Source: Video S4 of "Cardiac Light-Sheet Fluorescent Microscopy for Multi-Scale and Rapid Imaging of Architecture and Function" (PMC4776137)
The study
The authors build a tunable light-sheet microscope for hearts of different sizes (live zebrafish embryos, cleared adult zebrafish hearts, cleared neonatal mouse hearts) and add computation to improve resolution in time and space.

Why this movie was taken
It shows the live-embryo application. The embryo is Tg(cmlc2:gfp), so heart muscle cells carry GFP (green); it is anaesthetised in tricaine and held in low-melt agarose. The text cites this movie for embryos at 100 hours post fertilization. At each depth a camera recorded 300 frames at about 100 frames per second; the depths, recorded at different times, were then aligned computationally to the same point of the heartbeat and stacked into a volume for each time point. The movie is a single-panel 3-D rendering on a blue-grey background, not a raw optical section. No labels, clock or scale bar are visible in the frames supplied; the time per movie frame is not stated. Some frames are repeats.

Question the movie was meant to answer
What do the 3-D form and size of the living heart look like over time, and do they change?

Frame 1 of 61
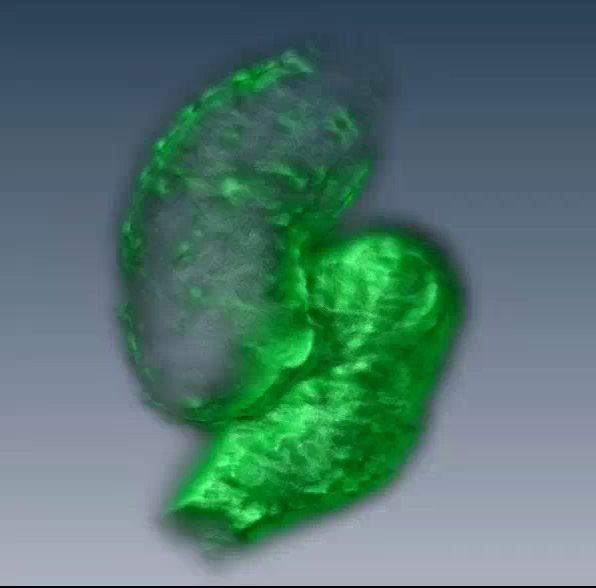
This is the two-chambered heart of a roughly four-day zebrafish embryo, seen only through its muscle, because cmlc2 drives GFP in cardiomyocytes; blood, endocardium and valve leaflets are unlabelled. The large, thin-walled sac is most likely the atrium, and the compact, strongly fluorescent chamber folded against it the ventricle, whose denser muscle yields more signal. The ventricle tapers to an open-looking end, probably where its myocardium meets the unlabelled outflow tract; the atrium's faint far end may be its venous inflow.

In zebrafish, a wave of excitation normally starts at the inflow, contracts the atrium, pauses at the atrioventricular canal, then contracts the ventricle, so the chambers fill and empty in alternation while valves limit backflow. The movie asks how each chamber's shape and volume change through that cycle, reconstructed from many beats aligned to the same phase.

Here the atrium appears distended: its cardiomyocytes form a thin, patchy shell around a wide, signal-poor interior, as expected of a blood-filled chamber. The ventricle looks compact with a strong wall signal, which would fit ventricular contraction during atrial filling. One frame cannot establish phase, however, since the ventricle's normally thicker wall would look dense anyway; the coming size changes should decide.

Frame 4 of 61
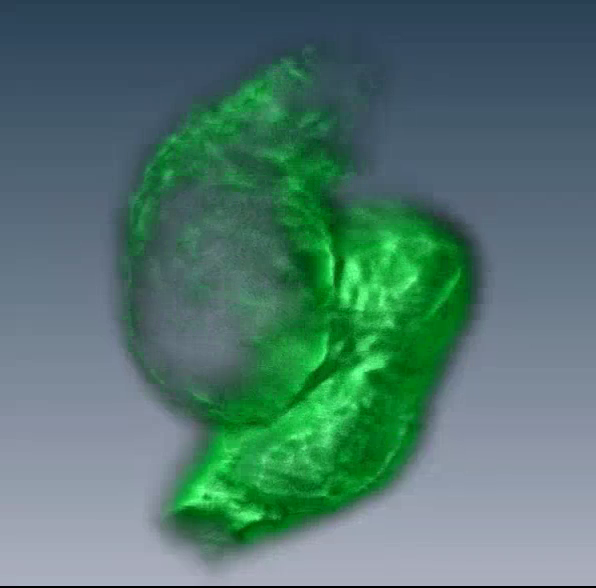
The atrium has begun to contract, starting at its presumed venous inflow end, which is where zebrafish pacemaker cells are known to sit. There the muscle draws inward, and its scattered GFP patches merge into a denser, narrower wall, as expected when shortening cardiomyocytes crowd together. The half nearer the ventricle stays distended, and its inner wall bulges toward the ventricle. It has probably not yet been activated and is taking up blood squeezed from the inflow side. Contraction is therefore regional and looks like a travelling wave, with most of the change coming late in the interval.

The ventricle's end opposite the outflow extends outward while the outflow end stays anchored, and its wall signal there becomes less uniformly intense. That fits a relaxed ventricle starting to receive blood, though the bulging atrium could also be pushing it aside. The first frame therefore probably caught the atrium full, near the end of its filling, with the ventricle at or just past its smallest volume.

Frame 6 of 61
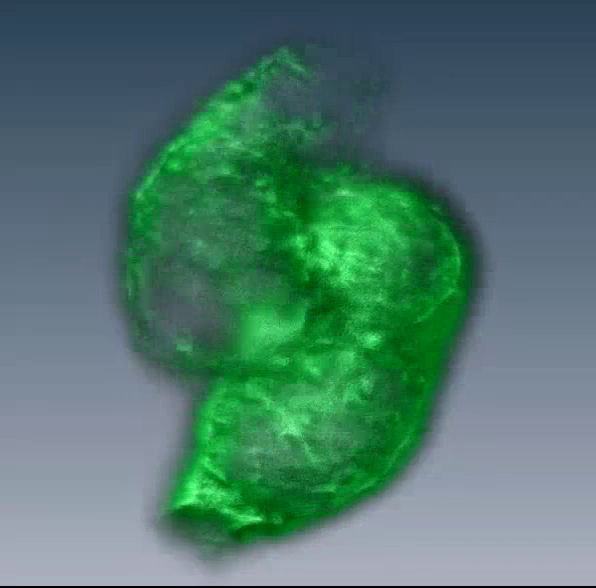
The contraction has now reached the half of the atrium next to the ventricle, and the ventricle is filling. The atrium's formerly bulging inner wall has drawn back and its rounded lower end has retracted, while its outer wall higher up barely moved. The once clear interior shows more muscle signal as the walls close in. Activation of the inflow half first and this half second supports a wave travelling toward the ventricle.

The ventricle enlarges in two directions. Its end opposite the outflow keeps extending, about as far as in the previous interval, and its flank beside the atrium now widens into the space the atrium gives up; its outer curve and outflow end hold nearly still. Its dense streaks spread into a more diffuse wall around a paler interior, as expected when relaxed muscle is stretched by incoming blood. Since it grows while the atrium retreats, filling now explains its expansion better than being pushed aside. The dense patch between the chambers may be gathered muscle near the atrioventricular canal, but the opening and valve are not resolved.

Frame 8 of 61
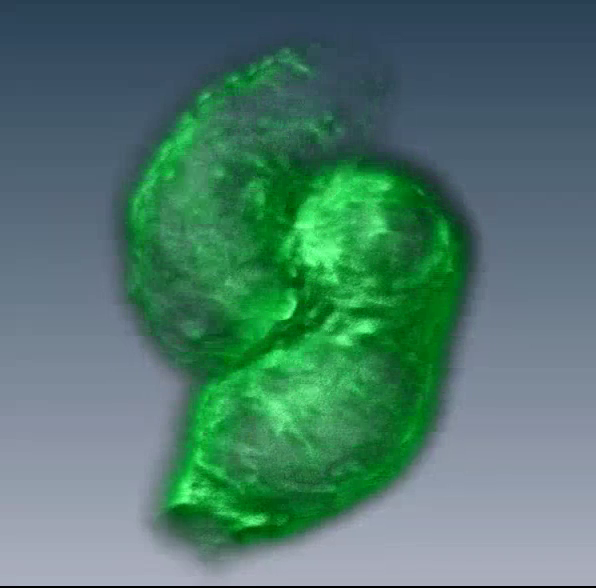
The atrium is finishing its contraction at the end next to the ventricle, while its inflow half may already be starting to relax. The lower atrial wall draws further in and the muscle signal across this half becomes fuller, as expected when shortening cardiomyocytes bring the walls together. At the inflow end the previously dense muscle thins to a narrow rim around a paler interior. That is the order expected if the region activated first also recovers first, though it needs later frames to confirm it.

The ventricle probably holds most of its filling volume now: it bulges slightly further beside the atrium, and paler interiors show in both its lobes. Its outer curve moves slightly inward, too little to call contraction. Between the chambers, the dense patch tightens into a rounded knob beside a sharp cleft. This may be myocardium of the atrioventricular canal narrowing, which would help limit backflow, but the unlabelled valve cannot be judged.

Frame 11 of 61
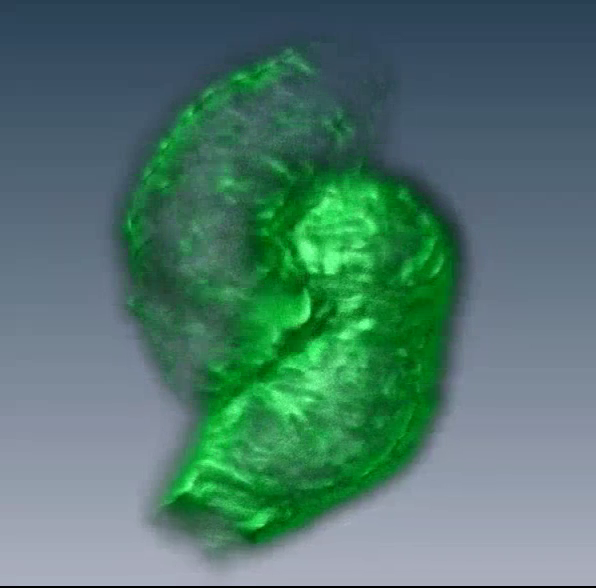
The heart is handing over from atrial to ventricular contraction. The atrium relaxes first: its muscle signal thins to scattered patches around a paler interior, and its lower end lengthens a little, as expected when cardiomyocytes spread apart while blood returns. The paling now includes the half next to the ventricle, supporting the earlier suggestion that recovery follows the same order as activation.

The ventricle then begins to shorten, and both of its lobes take part. The half near the outflow narrows by roughly 5%, and the wall next to its anchored exit already moves in while the far end has not yet retracted; the far end then draws back. The wall gathers into denser streaks, probably folded muscle or early trabecular ridges. This suggests early ejection, though unlabelled blood cannot show it.

The knob between the chambers moves toward the ventricle, and streaks in the neighbouring atrial wall stretch toward it. The contracting ventricle is probably pulling on the atrioventricular junction, which would help the atrium refill.

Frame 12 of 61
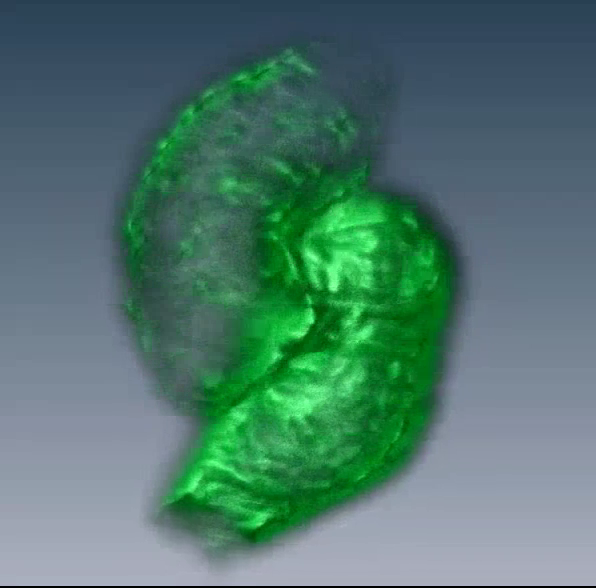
The ventricle is now clearly contracting, which confirms the onset suggested in the last note. Its end opposite the outflow draws in markedly within one movie frame, uncovering a strip of muscle behind it, probably atrial wall or the junction region. The outer curve also moves inward slightly. Fine streaks in this lobe gather into fewer, thicker ridges, as expected when shortening cardiomyocytes fold the inner wall or crowd young trabeculae together. The half near the outflow narrows a little further and its paler interior fills with muscle signal while its end stays fixed, so both lobes are shortening together. The far lobe probably moves most because it is the free end. In embryos of this age, calcium imaging found activation spreading from the outer curvature toward the base and ending at the outflow tract (PMC2430899), but the wall motion here does not show such an order.

The atrium keeps filling: its lower half becomes paler and rounder as its wall thins. The knob between the chambers loses its smooth round face and shifts slightly toward the outflow, fitting continued pull on the atrioventricular junction by the shortening ventricle.

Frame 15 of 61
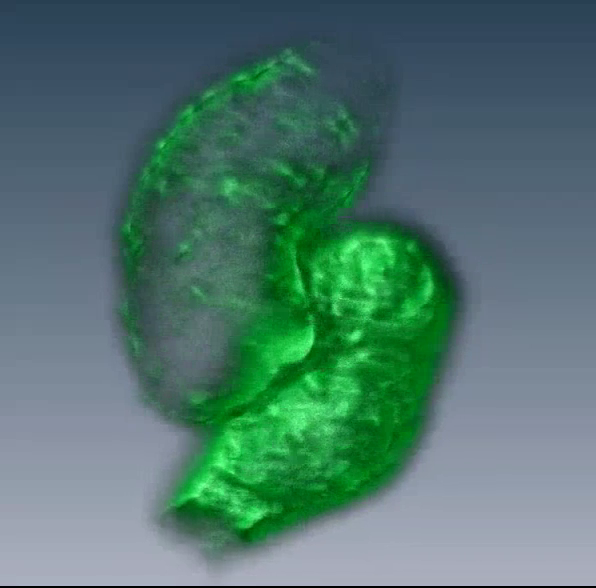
The ventricle is now well into its contraction, with both lobes still shortening toward the anchored outflow. The far end retracts further, exposing more of the muscle behind it, and the lobe becomes a compact ball whose parallel ridges rearrange into a tighter mesh, probably crowded trabeculae or a folded inner wall. In the outflow half, the paler interior fills with muscle signal and the side facing the atrium draws back, as expected if the walls are closing on a shrinking lumen; the outer curve hardly moves. The outflow half has been narrowing since contraction began, so the movie shows no squeeze travelling from the far lobe to the exit.

The atrium keeps refilling: its lower end lengthens and its wall signal thins further. Continued pull from the shortening ventricle probably helps, along with venous return, because the junction between the chambers is carried toward the outflow as the atrium lengthens.

The knob at that junction has become smooth and round again while the atrium fills, so its earlier rounding was not good evidence of the atrioventricular canal narrowing.

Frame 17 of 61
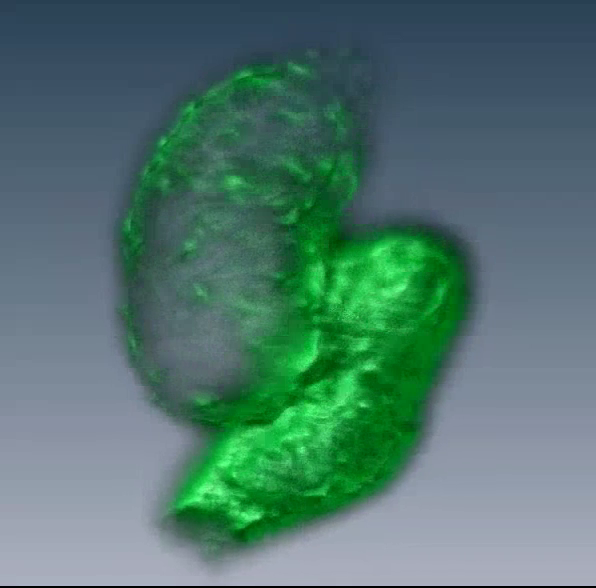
The reconstructed heartbeat returns to its starting state and begins again: the ventricle finishes emptying, then the atrium starts to contract at its inflow end. Frame 16 repeats frame 1, and frame 17 repeats frame 3, down to individual patches of wall muscle, so this is the same aligned beat shown again and cannot count as independent support for the inflow-first order. Most of the change comes in the last movie frame. The atrial inflow tip pulls in and its side wall there becomes shorter and more rounded, while the half near the ventricle stays pale and widens toward the ventricle, as expected if a new excitation wave squeezes blood toward the still-relaxed half.

The ventricle's outflow half is still narrow, and its bright ridges crowd into a compact band, which fits a volume near minimum. Its far lobe shifts outward, away from the atrium, and the tight mesh loosens into broader patches. That may be the first relaxation, but the swelling atrium could also be displacing the lobe. The knob between the chambers shrinks to a narrow edge as the atrium widens, probably because the junction is being stretched or turned.

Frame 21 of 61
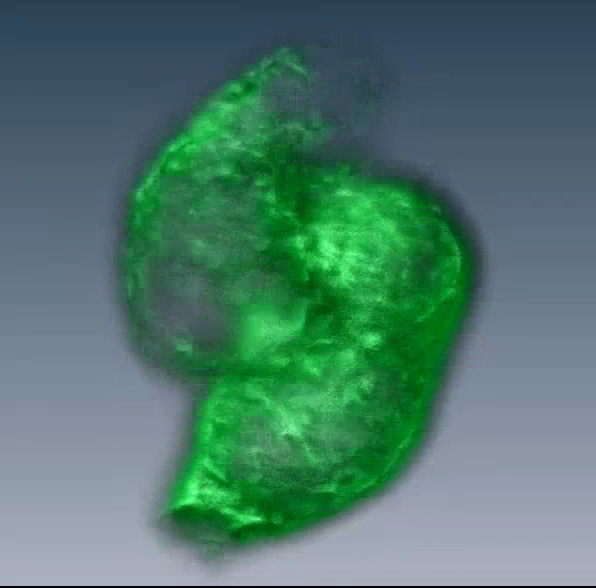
The replayed beat again shows the atrium contracting from its inflow end and the ventricle filling in two stages. Inflow-half muscle first draws in and becomes denser, while the half next to the ventricle stays wide and bulges against it. That half then retracts along its lower end and inner wall, so the wave has reached it too. These are the same images as frames 4 and 6, so they add no second test of the order.

During the first stage the ventricle already lengthens: its far lobe extends clearly beyond its short parallel ridges, although its outflow half stays narrow. Within the next movie frame the far lobe extends further and the chamber widens toward the atrium, its ridges spreading into a diffuse wall around a paler interior, while the outflow end stays anchored. Lengthening thus starts while the atrial half beside the ventricle is still distended, and widening waits until that half squeezes. The first stage could reflect ventricular relaxation, early inflow or a push from the bulging atrium; the second fits delivery by the atrial squeeze. Atrial force matters in this species: weak atrium mutants have reduced flow through the ventricle and an underdeveloped ventricle (PMC5679653).

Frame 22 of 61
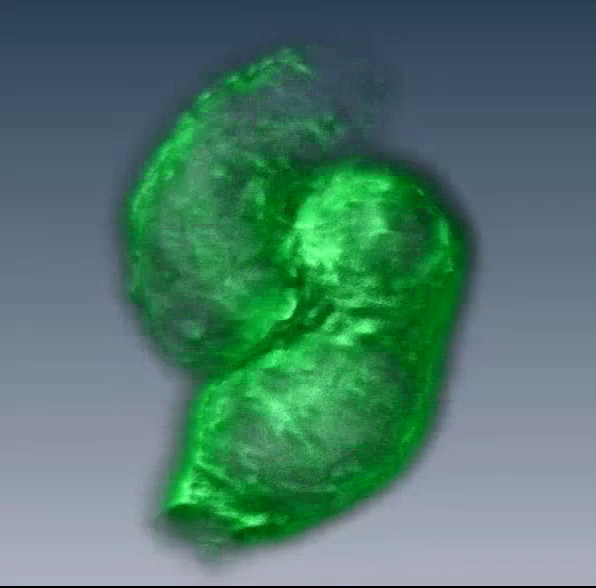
The atrium is completing its squeeze at the end next to the ventricle while its inflow half begins to relax. Dense inflow muscle thins to a narrow rim around a paler interior, whereas the half near the ventricle pulls in its lower outer wall and fills with muscle signal as its walls close. Within the beat, relaxation therefore follows activation order.

The ventricle adds a last, smaller volume: its outflow half widens toward the atrium and its far lobe extends only slightly, becoming smoother and rounder. The outer edge of the far lobe moves slightly inward, probably because the lobe swings into the space the emptying atrium leaves, since the chamber is still growing in length and width. Filling is probably near its end.

The knob between the chambers rounds up again beside a sharp cleft, probably because the swelling ventricle and shrinking atrium fold the junction between them.

The wall pattern reproduces frame 8 patch for patch, so this is the same reconstructed beat replayed. The match says nothing about how regular the heart is, and because some frames are held, the number of movie frames between the two states is not a beat duration.

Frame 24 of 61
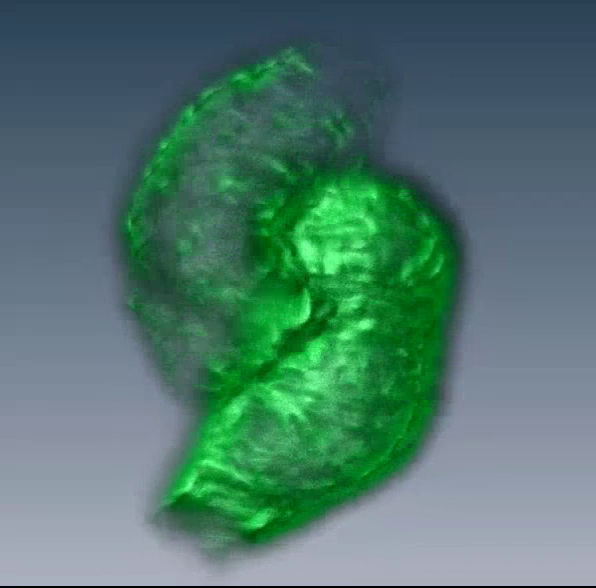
The replay reaches the handover to ventricular contraction, and the atrium relaxes before the ventricle's far end visibly retracts. First the atrial wall pales from the inflow half through the middle, while muscle beside the knob stays denser, and its lower end starts to lengthen. This is recovery in activation order. The ventricle's far lobe hardly retracts at that step, though its smooth wall already gathers into curved ridges; it then draws back and the ridges tighten into parallel bands, as expected of shortening cardiomyocytes crowding trabeculae or folding the inner wall.

The outflow half changes at least as early, as in frames 8 to 11, which these images repeat: its outer wall near the exit moves in first and its bulge beside the atrium then flattens, while its end stays anchored. A far-lobe-first order is therefore not supported, although the refilling atrium could be pressing on that wall.

The knob shifts toward the ventricle and a broader band of muscle appears behind it, supporting the idea that the contracting ventricle pulls the junction and helps stretch the atrium open.

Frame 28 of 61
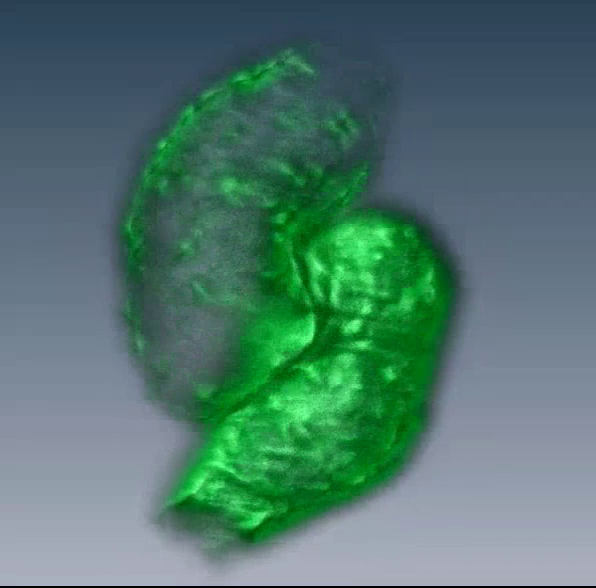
The ventricle is well into its contraction, and it shortens mostly lengthwise toward the anchored outflow. The image first repeats unchanged, which isn't a cardiac pause; the far lobe then retracts over two steps and bares a strip of probable atrial or junctional wall. Its parallel ridges fan out and break into a patchy mesh, as expected when shortening cardiomyocytes crowd trabeculae or fold the inner wall. A crease deepens between the lobes, so the chamber also seems to buckle at its inner curve.

The outflow half contracts at the same time: its outer curve draws in slightly and muscle signal fills its paler interior, probably as the lumen narrows. Shortening of both lobes together gives no sign of a squeeze that starts in one and travels to the other.

The atrium refills, its lower end lengthening and its wall thinning, while the junction is carried toward the outflow by the shortening ventricle.

These states already appeared in frames 11 to 14, so they restate the same reconstructed contraction.

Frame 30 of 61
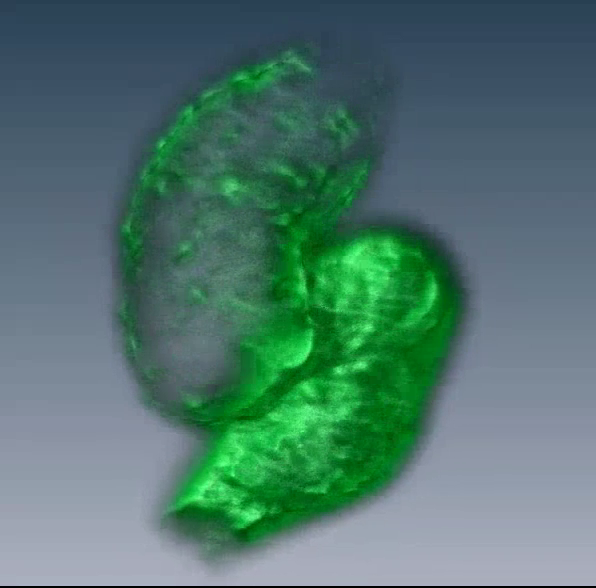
The ventricle reaches the end of its contraction: its far lobe draws in clearly in the first step toward the anchored outflow, then almost stops. The slowing fits late ejection giving way to minimum volume. The outflow half scarcely narrows now. Its atrial side pulls back slightly, while the outer curve beside the junction and far lobe drifts outward, so the ventricle is shifting away from the atrium more than it is still squeezing.

The far lobe's patchy mesh merges into a dense central mass with a curved band along its outer side. The crowded trabeculae are probably being pressed together as the lumen closes, with the band perhaps marking a fold of wall.

This outward shift comes before the atrial inflow end visibly contracts, so atrial contraction is not needed to explain it; the filling atrium may nudge the ventricle, or the ventricle may bend as it shortens.

The atrium is almost full: its lower end lengthens slightly and its wall stays thin. The knob between the chambers rounds again, perhaps because the retreating ventricle gives it room.

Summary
The zebrafish heart at about four days works as two muscle pumps in series. No time per frame is given, so times are movie frames.

At frame 1 the atrium is a thin, distended shell and the ventricle is compact, near its smallest volume. By frame 4 the atrium contracts at its presumed inflow end; by frame 6 the squeeze reaches the half beside the ventricle, which lengthens and widens as its wall ridges spread. By frame 8 the ventricle is nearly full and the atrial inflow end begins to relax. The ventricle shortens by frame 11, both lobes together, and by frame 16 it is compact again while the atrium has refilled.

That is one reconstructed beat of ten distinct states. Frame 16 returns to frame 1, and the rest of the movie replays the same states, some held for several frames, until it freezes early in ventricular contraction (frames 54–61). The repeats are not independent beats. The unlabelled blood, valves and electrical activity were inferred.

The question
Partly answered. The movie clearly shows that the living heart's form and size change through the beat, with the chambers alternating. In frames 1, 16 and 30 the atrium is long and distended while the ventricle is short, with a crease between its lobes. In frames 8 and 22 the atrium is smaller and the ventricle longer and rounder. Between frames 22 and 30 the ventricle shortens by about 13% in a straight line from its nearly fixed outflow end, and its outflow half narrows by a similar fraction.

Absolute size, volumes, ejection fraction and heart rate cannot be read without a scale bar or clock. Alignment of many beats and replay of one cycle hide beat-to-beat variation, and growth cannot be assessed.

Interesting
1. The junction between the chambers moves toward the ventricle as contraction begins (frames 8–11), then toward the outflow as the ventricle shortens and the atrium lengthens (11–15). Ventricular pull may help refill the atrium. The movement is fairly certain, its role is not. Tracking labelled blood cells in mutants with a non-contracting ventricle, such as *silent ventricle* (PMC2430899), would test it.

2. The ventricle enlarges in two stages. It lengthens while the inflow half of the atrium contracts (frames 3–4) and keeps lengthening, but widens only when the half beside it squeezes (frames 4–8). The first stage may be relaxation, early inflow or displacement. If the ten states are evenly spaced, enlargement takes fewer steps than shortening, in line with faster ventricular wall motion in diastole than in systole in 2–5-day embryos (PMC2291041). Measuring chamber volumes and blood flow together, then silencing the atrium optogenetically, would separate atrial push from ventricular relaxation.

3. Ventricular ridges gather and spread with the contraction, while a crease deepens between the lobes (frames 11–15). These ridges could be crowded trabeculae or passive folds; I am unsure. Membrane-labelled cardiomyocytes, imaged with and without Erbb2 inhibition to block trabeculation, should distinguish them. At 100 hours, calcium imaging found activation starting along trabeculae, spreading from the outer curvature to the base and ending at the outflow (PMC2430899); the near-simultaneous wall motion here does not resolve that order, so calcium and motion should be recorded together.

